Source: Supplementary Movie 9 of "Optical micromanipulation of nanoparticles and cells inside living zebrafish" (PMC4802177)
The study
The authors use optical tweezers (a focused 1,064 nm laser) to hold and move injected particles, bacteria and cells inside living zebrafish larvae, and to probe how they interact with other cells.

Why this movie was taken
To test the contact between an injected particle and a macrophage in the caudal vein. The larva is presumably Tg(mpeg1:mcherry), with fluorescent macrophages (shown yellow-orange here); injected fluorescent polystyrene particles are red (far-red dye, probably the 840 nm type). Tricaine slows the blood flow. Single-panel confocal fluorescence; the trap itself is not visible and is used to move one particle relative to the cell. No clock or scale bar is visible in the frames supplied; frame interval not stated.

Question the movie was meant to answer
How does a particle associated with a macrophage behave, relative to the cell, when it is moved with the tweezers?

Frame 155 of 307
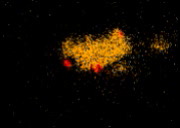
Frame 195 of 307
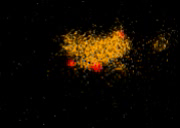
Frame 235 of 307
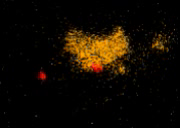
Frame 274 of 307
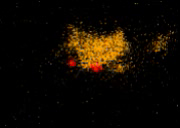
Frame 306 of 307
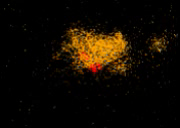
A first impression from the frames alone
Cell divides into a dim, ragged sheet and a bright body, and the particle slows to a stop near their border. Seen: the formerly tapered half becomes dimmer and more ragged than the body. In 274-306 the particle crosses the margin, moves inward with shrinking steps and almost stops close to the transition to the brighter body. Known: thin lamellae hold less cytoplasmic label than the cell body, and actin flowing rearward in a lamella can carry surface-bound beads inward until the flow ends near the body. Inference: the last movement may be partly cell-driven transport over a newly spread lamella, with the stop marking where flow ends. Trap steering that simply ended there is equally compatible. This is a more specific reading than pushing into the cell.

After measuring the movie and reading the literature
Laser-pushed bead slows inside a thinning macrophage edge
In one zebrafish macrophage, one side really does become dimmer, but this was complete before the bead went in, and the bead was pushed in by a laser trap and slowed to a creep, with no clear sign that the cell carried it.

What cannot be tested comes first. There is no trap record, no depth information, no release of the trap and no inhibitor, and only one cell and one entry (1 of 1) are available. The cause of the slowing therefore remains inference.

The authors moved a bead with a laser trap to learn whether it sat on or in a macrophage. The reader noticed a dim, ragged half of the cell and a bead that slows near the bright body, and suggested transport by actin flow over a new lamella.

The dim half is real. Its signal falls about 40% while the body loses about 10%, and new signal appears at the upper left. So the cell changes shape; thinning and leaving focus cannot be told apart. With a fixed bead-free mask, the dimming of the old flank is complete before the bead crosses the margin, so the entry did not cause it.

The slowing is real too. Over unique images the bead runs at 1.15 µm/s outside, 0.89 while crossing and 0.13 afterwards. Three of four ways of locating the bead agree on a tail of 0.13-0.15; the fourth is noisier and, after trimming, includes zero. It is a creep, not a clear stop. The border is not a good landmark: it appears to move inward as the bead arrives, but most of this is overlay. A fixed mask leaves about 8%, reversed in the last image. Speed does fall as local brightness rises (Spearman -0.86), yet both simply follow time.

Actin transport fails for the entry. The published figure draws the trap on the bead at 107.6, 112.4 and 126.2 s, and the authors say they pushed harder. Entry speed is that of other moves in this movie, and about 19 times that of beads on fibroblast lamellipodia. In the one earlier approach the bead also slowed at contact, then rested without entering.

What speaks against a purely passive ending is the creep: 0.13 µm/s, against 0.01 for the bead resting at the edge. Slow steering or pull by the cell could give it; I cannot separate them. In the 136.1 s panel, beyond the movie, the dim flank is largely gone and the bead lies at the cell's edge, so the place near the border may be a moment in a withdrawal.

Near-infrared light alone can make macrophages extend pseudopodia, a caution about the earlier reshaping. What remains is a forced push that the authors report and plot, with an undiscussed shape change in one cell.

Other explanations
(1) Actin transport for the whole entry: under 3%; about 19 times too fast, trap on. (2) Cell-driven drift in the tail only: about 12%. For: 0.13 µm/s, about 0.09 relative to the static bead between the 112.4 and 126.2 s panels (hand estimate), two to three times published flow. Against: trap cross still on the bead at 126.2 s; range reaches zero with one method after trimming; 1 event. (3) Steering or resistance for the tail: the main reading; not separable from (2) without the log. (4) Bleaching: cannot by itself give a 40% left loss with 10% body loss and an upper-left gain; a contribution is likely, since total signal falls about 15% (neighbour falls too). (5) Tilt or loss of focus: open. (6) Trap light reshaping the cell: 1,064 nm light induces macrophage pseudopodia; possible, untested. (7) Border shift from overlay or display: largely; with a fixed mask the shift is about 8% and reverses in the last image.

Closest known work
Nearest for the mechanism: PMC5299216 (opened, passages): poly-d-lysine beads set by optical trap on Swiss 3T3 lamellipodia move rearward at 46.6 ± 23.3 nm/s, as fast as actin; flow slows in the lamellum. Differs: fibroblast in vitro, no forced push, and 19 times slower. PMC4802177 (source, passages and Fig. 2): same event, reports forced entry and firm adhesion. PMC12086205 (opened, passages): 1,064 nm light alone, minutes of irradiation, induces pseudopodia and phagocytosis in macrophages, also in zebrafish larvae. PMC1564038 (abstract only): zymosan placed on macrophages with tweezers in vitro and engulfed. Left as new: only the measured slowing and the earlier dimming of one flank in one cell.

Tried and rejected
Frame-by-frame speeds on repeated frames. Bleaching as sole cause of the dimming. My own first reading that the zone ahead of the bead dims by nearly a fifth: a fixed mask reduces it to about 8% and the last image reverses it. Speed-intensity correlation as evidence (confounded by time). A faint orange spur as the tether the authors could not see: 3.0-4.7 grey levels at u92-105 against 0.4-2.0 in parallel lines, but at u106-113 a neighbouring line is as bright and the bead is elsewhere.

